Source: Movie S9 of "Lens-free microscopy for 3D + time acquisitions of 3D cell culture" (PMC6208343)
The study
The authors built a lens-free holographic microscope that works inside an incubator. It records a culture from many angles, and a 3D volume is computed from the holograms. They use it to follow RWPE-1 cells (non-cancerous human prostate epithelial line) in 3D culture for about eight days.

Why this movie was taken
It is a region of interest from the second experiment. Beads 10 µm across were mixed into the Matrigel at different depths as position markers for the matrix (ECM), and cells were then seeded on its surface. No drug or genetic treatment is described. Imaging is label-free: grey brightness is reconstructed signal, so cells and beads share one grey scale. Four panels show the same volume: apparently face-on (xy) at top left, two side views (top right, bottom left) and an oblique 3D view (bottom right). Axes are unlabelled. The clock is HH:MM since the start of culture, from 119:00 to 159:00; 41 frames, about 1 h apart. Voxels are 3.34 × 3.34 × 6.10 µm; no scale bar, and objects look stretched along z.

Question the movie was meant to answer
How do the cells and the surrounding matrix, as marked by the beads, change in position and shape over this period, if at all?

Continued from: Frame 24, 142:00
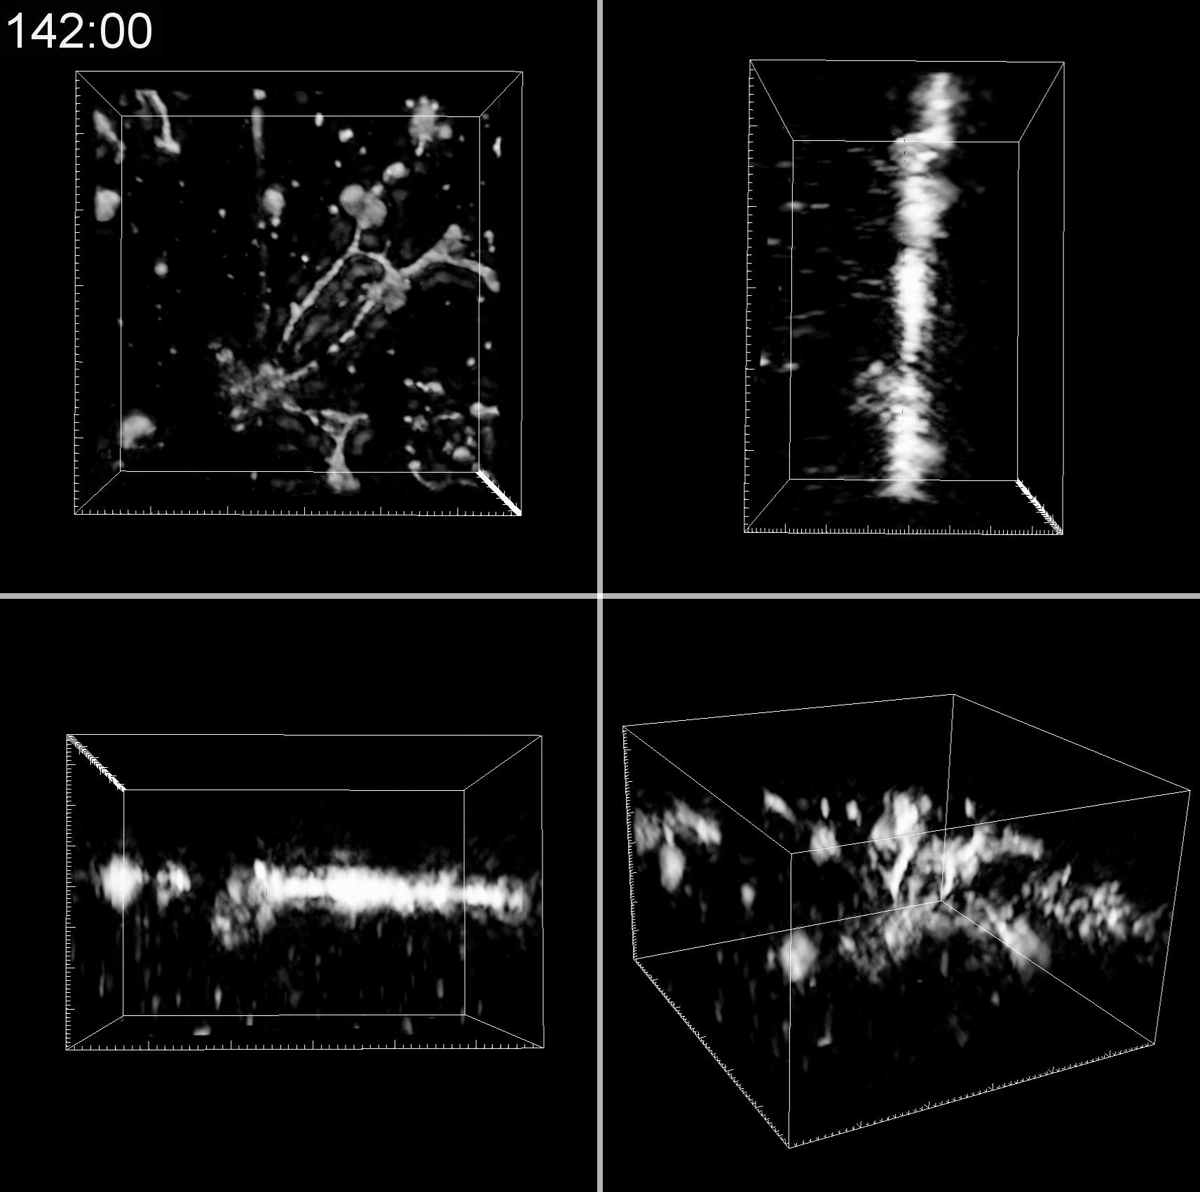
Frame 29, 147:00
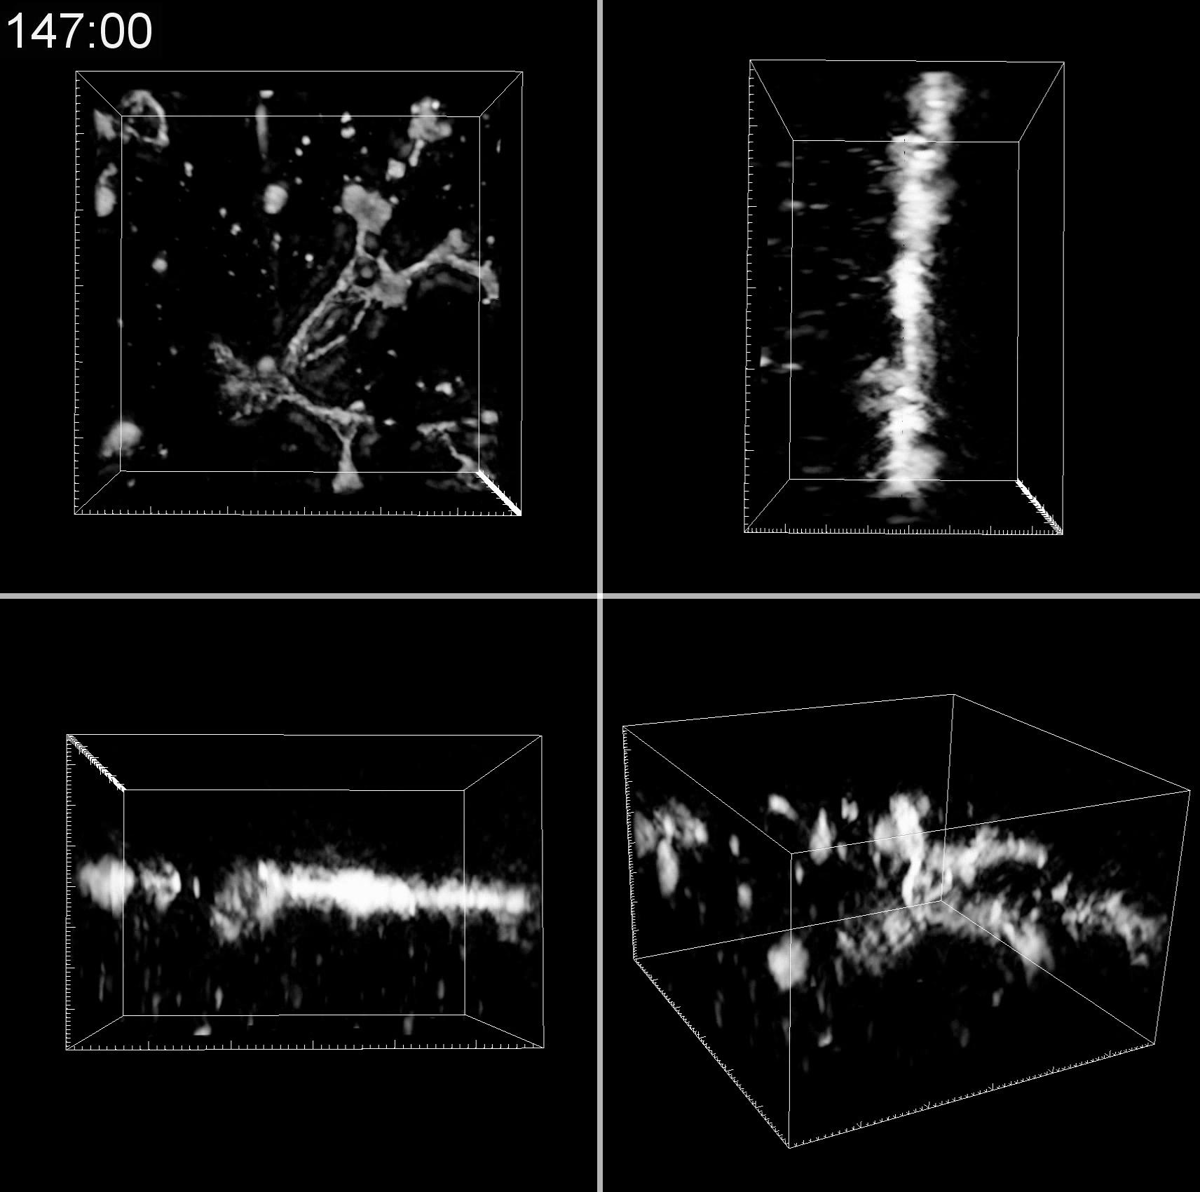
The surface cells are rejoining their network through the mobile hub. The curved cord stopped short of the hub at 142:00, reached it by about 145:00, and now runs almost straight into a node whose other arm continues to the Y-shaped lower cluster. Protrusions or cell chains probably met and were then thickened by incoming cells. Renewed tension could explain the straightness, though shape alone cannot prove it.

At the cord's other end, its bend and the branched group have drawn together, shrinking the space between them to a small opening. The paired rounded bodies have merged into one angular mass on a thicker stalk, which suggests their cells are spreading into the cord. Away from the hub, a curved strand has closed into a ring, and scattered pieces of the lower network have partly regrouped into short strands.

A distant rounded body backed away from the hub, most likely by its own migration, since its neighbours did not follow. The deep specks stayed within a few micrometres of their 142:00 positions and did not return to where they began, so the earlier matrix deformation is retained. The remains of the pale band crept about 15 µm further sideways, a sign that the shallow gel is still giving way.

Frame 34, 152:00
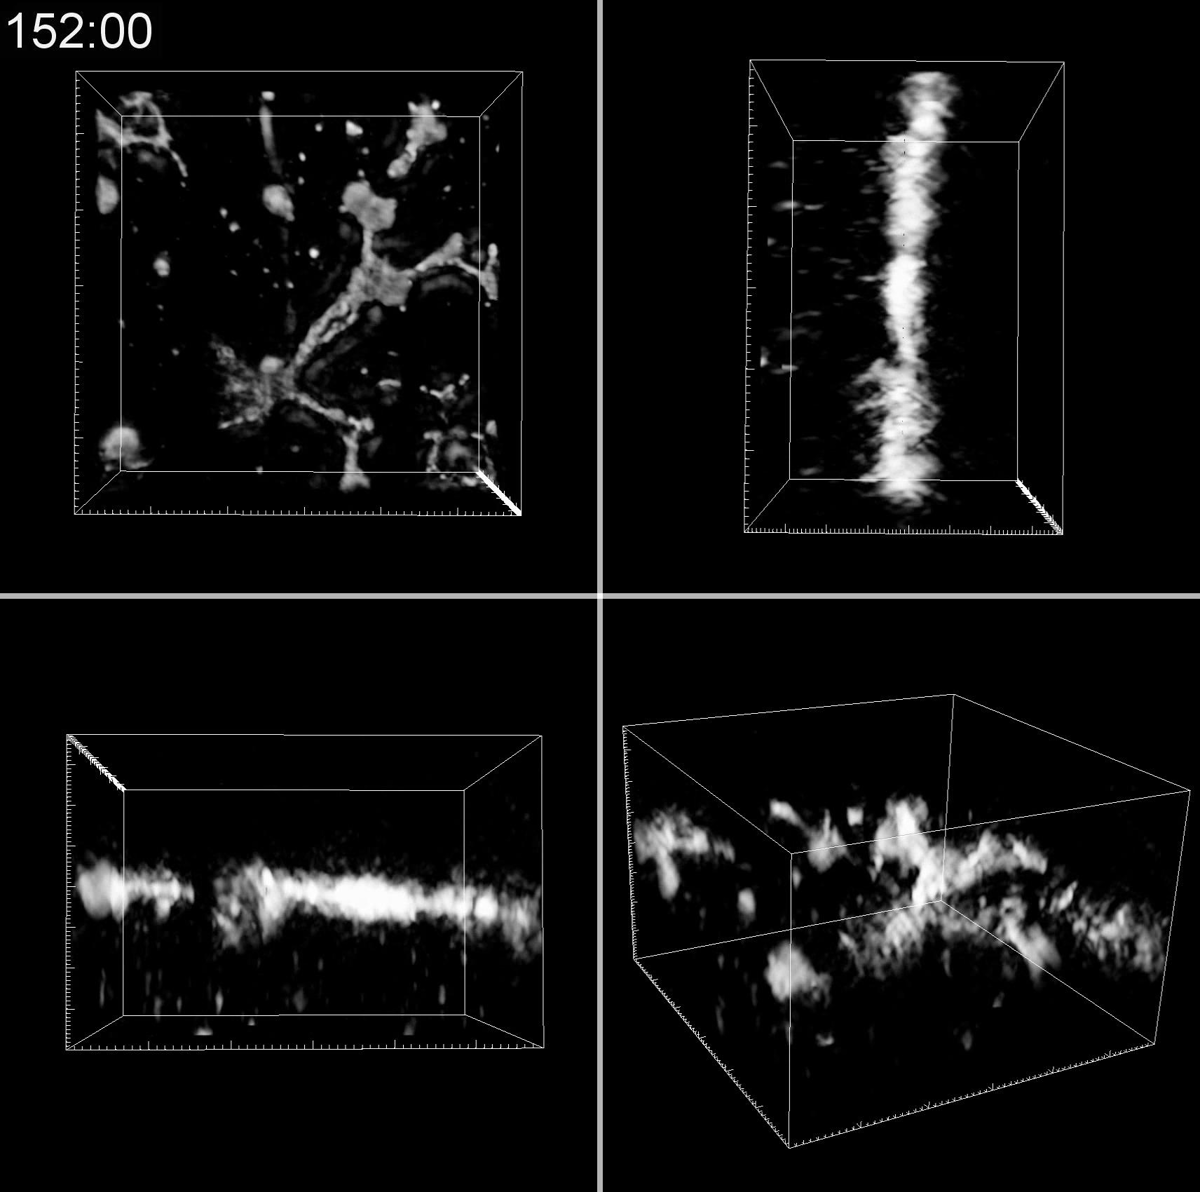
The surface cells are zipping two neighbouring strands into one thicker cord, and the gel below is moving again. At 147:00 a thin limb from the branched group ran beside the curved cord. Over the next few hours it drew in until only a narrow slit remained, and the small opening at the bend filled to leave a compact, angular node. Cadherin-based contacts probably spread along the touching strands while actomyosin tension pulled them together; cells crawling into the gap could do the same. The hub stayed attached and nearly in place, so the rejoined link has lasted about seven hours.

Elsewhere, the ring sent out a thin process by about 150:00, a cell or cell chain exploring outward, and became angular. A separate rounded body joined its neighbouring cluster as a short strand. The lower network's short strands broke up again into a loose ring of fragments, so its regrouping was temporary.

Many deep specks near the network moved about 3–6 µm during these five hours, whereas most distant beads in the culture moved only 1–2 µm. They share one direction, from the pale band's side toward the branched group's side, instead of converging on the hub. The pull may come from the thickening cord and branched group, or from cells beyond this region.

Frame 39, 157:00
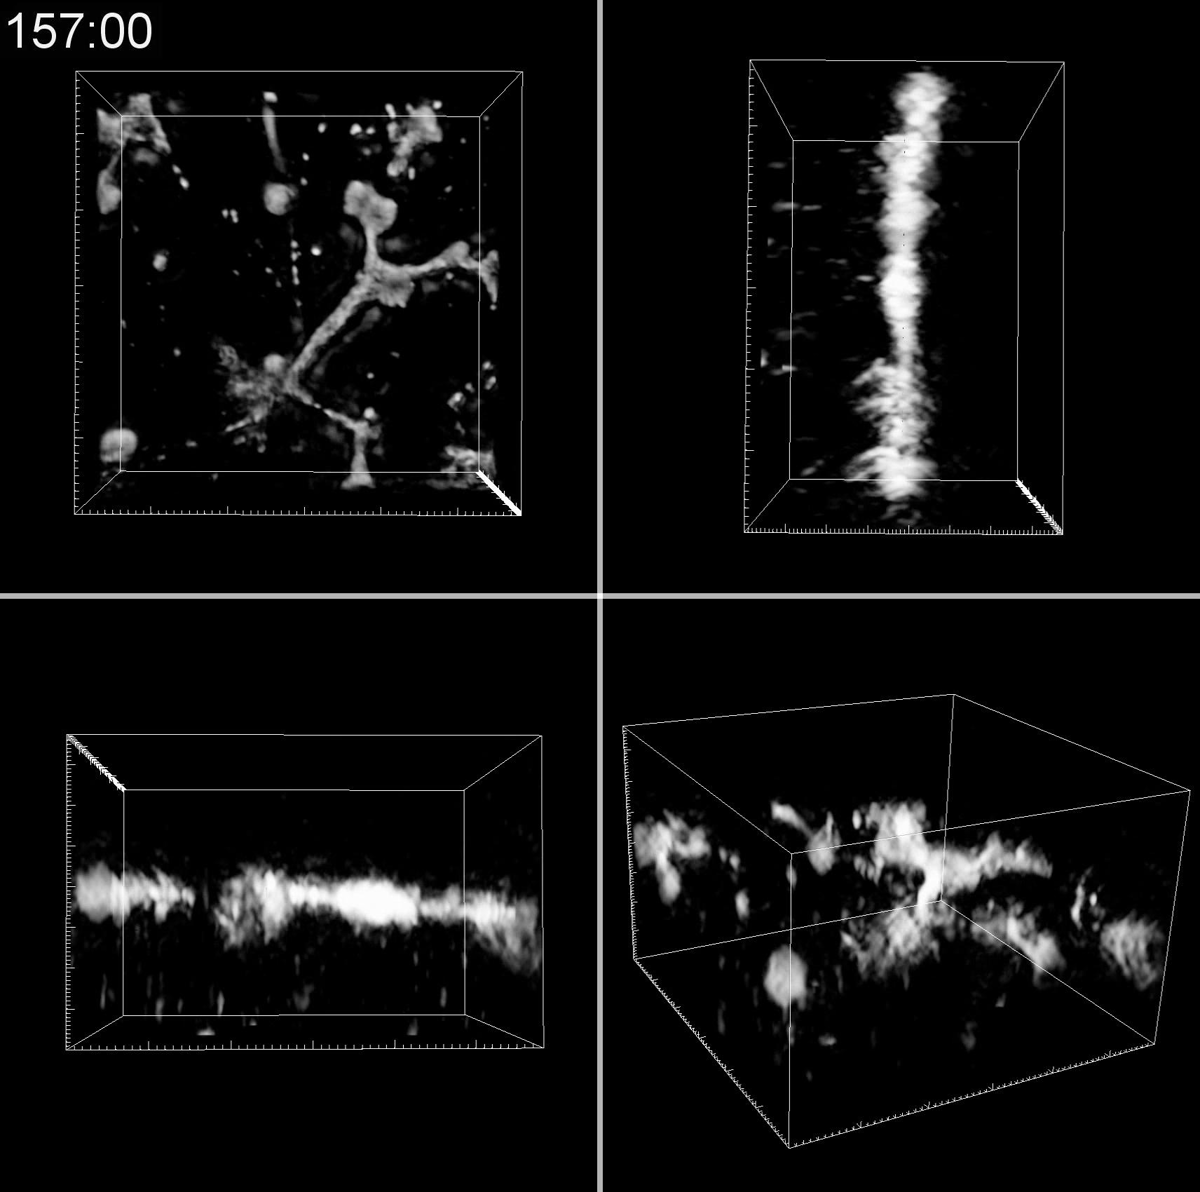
The surface cells have finished zipping the paired strands into one cord: the slit that remained at 152:00 closed by about 155:00, leaving a smooth, nearly straight link between the branched node and the hub. Continuous cell-cell contact under actomyosin tension would give this shape, though cells filling the slit could too. The hub's other arm, toward the Y-shaped cluster, meanwhile came away from the hub at 156:00 and hangs on by a beaded thread at 157:00, probably after stretching or losing cells.

From about 155:00, a row of dots grew clearer between the rounded body and the hub, near the faded pale band's old path. They may be cells moving in file, or fragments or beads lined up on the old crease. Near the former ring, cells filled its opening and a stalk now joins it to the rounded body below, while its outward process broke into dots. The lower network split into fragments and a corner clump.

The gel continues to shift in the direction seen since 147:00. Deep specks near the network moved roughly another 2–8 µm between 152:00 and 158:00, mostly more than distant beads in the same culture. Their timing beside the closing cord suggests continued traction, but pulling by cells outside this region cannot be excluded.

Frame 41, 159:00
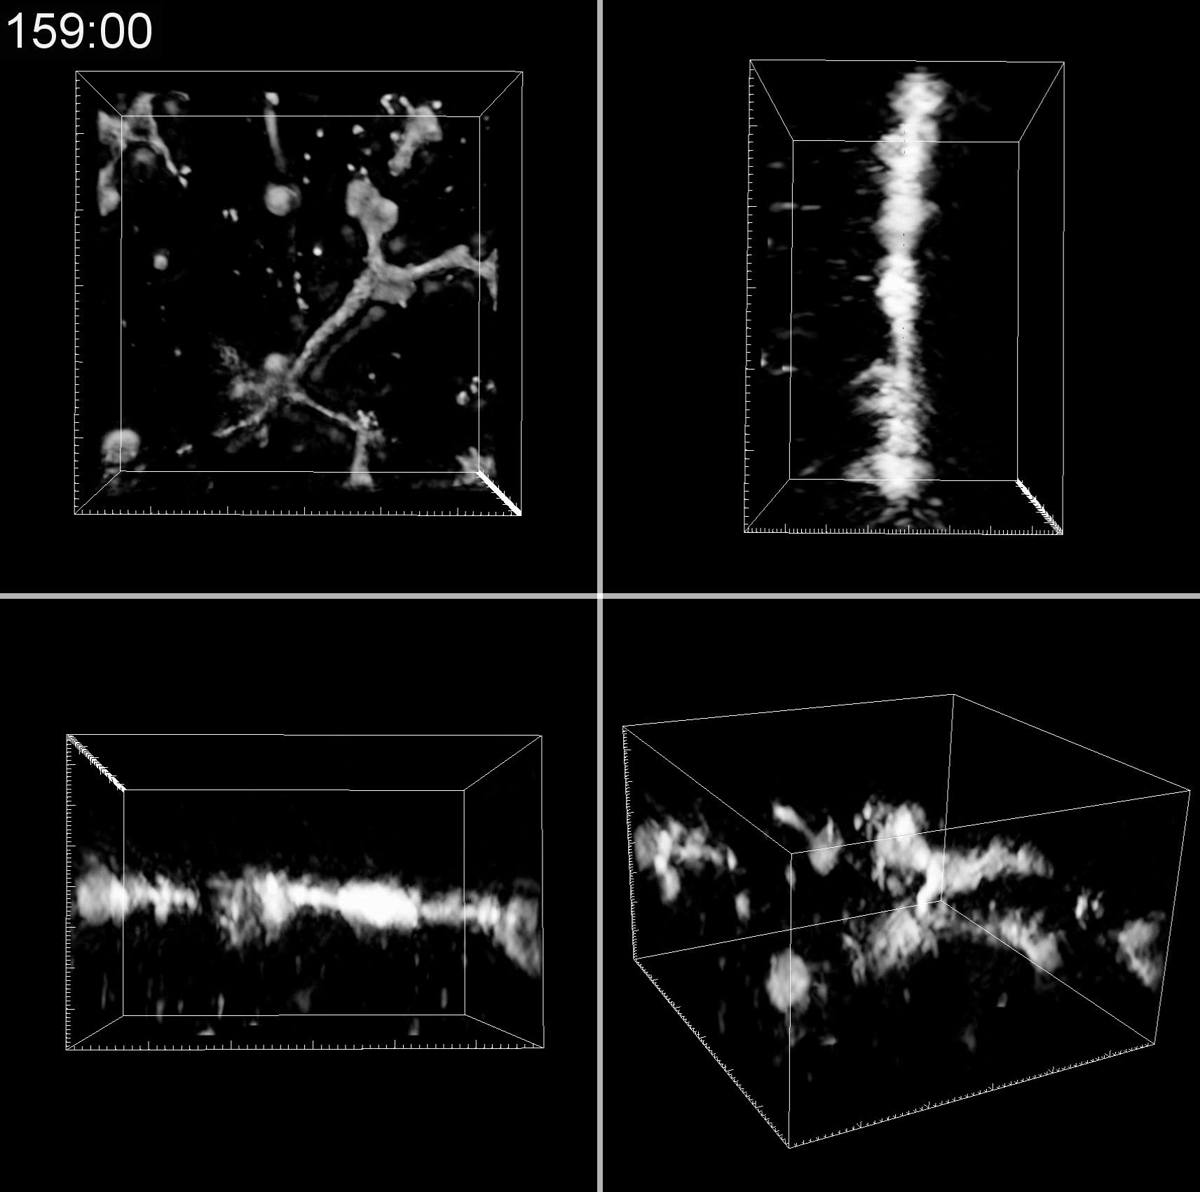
The surface cells are restoring weak links around the central cord, mostly within the last hour. The hub's arm to the Y-shaped cluster, a beaded thread at 157:00, is now thicker and continuous, and another arm reaches outward more clearly as the hub's diffuse mass slims into a star. Cells probably moved from the hub into its arms or spread along thin existing bridges, though sharper reconstruction could contribute. The former ring's dotted process is likewise continuous again, so its beading was not a lasting break.

The main cord holds, while the cluster beyond its node lengthens on a thicker stalk. The dots near the faded band's path now stop short of the hub.

Over these last two hours the specks shift by only a micrometre or two. Over the whole 40 hours the gel did deform: most deep specks around the network end about 7–20 µm from where they began, while most distant beads moved less than about 8 µm. The cells thus repeatedly made, broke and thickened links while pulling on their matrix, most strongly when the hub first formed.

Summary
RWPE-1 cells behave here as a shifting network that deforms the Matrigel beneath it. They probably grip the gel through integrins and each other through cadherins, with migration and actomyosin tension moving the links. At 119:00 most material is separate: rounded clusters, fragments and a short curved cord, beside a long pale band that predates the cords and is probably a gel crease or fibre. By 129:00 the curved cord reaches the branched group, and at 131:00–132:00 its end cluster meets cells at the band's foot, forming a hub. As this happens, surrounding bodies and specks are drawn inward together. The movement eases by about 136:00, around the time the curved cord parts near its bend. The hub then slides, fans below the layer (137:00) and relinks to the curved cord and the Y-shaped cluster by 147:00, while the band fades to a stub. Two parallel strands zip together between 147:00 and 155:00 as the gel moves again, and the resulting cord persists at 159:00. Overall, many pieces become fewer, thicker cords and nodes.

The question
Cells clearly change position and shape: compare 119:00, 142:00 and 159:00 for assembly, loss and re-formation of links, and 152:00 with 159:00 for zipping.

The matrix moves too. Between 128:00 and about 136:00, unlinked objects on several sides converge on the network: roughly 100 µm for the rounded body beside the band, about 40 µm for the paired bodies, and commonly 5–12 µm for deep specks. Distant beads in the same culture move only about 2–4 µm, so this is local deformation and not a drift of the sample. It largely fails to recoil. A second, slower displacement follows from about 147:00, in one common direction. This pattern fits traction by the aggregate, although force itself is not measured, and near the surface beads and small cells still look alike.

The cell layer also sinks, but the specks just beneath it sink roughly 60% as far, so most of this is shared movement. The layer sinks across the whole culture, by roughly 40 µm over these 40 hours, with an extra step near the hub at 129:00–131:00.

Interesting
1. The strongest pull coincides with the joining of two cell masses, and it slows as the curved cord parts. Joining may let cells contract as one unit, or contraction may bring the masses together. In airway smooth muscle on Matrigel with collagen, traction passed through the gel guides migration and branching [PMC11118126]. I am confident of the movement and its timing, less so of cause and effect. Laser cutting of the cord, or blebbistatin before 128:00, would test it.

2. The gel does not spring back, and the pale band straightens, thins and fades as the hub moves. The matrix may flow, be remodelled or stay under tension. My confidence is high for the lack of recoil and moderate for the band being matrix. Lysing the cells at the end would separate stored tension from permanent change; laminin imaging would identify the band.

3. The hub fans below the layer from 137:00, and the whole layer settles. Cells could be anchoring in, digesting or puckering the gel, while slow gel compaction or instrument drift could cause the culture-wide part. I am moderately confident of the dip and unsure of invasion. A cell-free gel, a fixed reference on the dish, protease inhibitors and confocal imaging of actin with fluorogenic matrix would separate these.

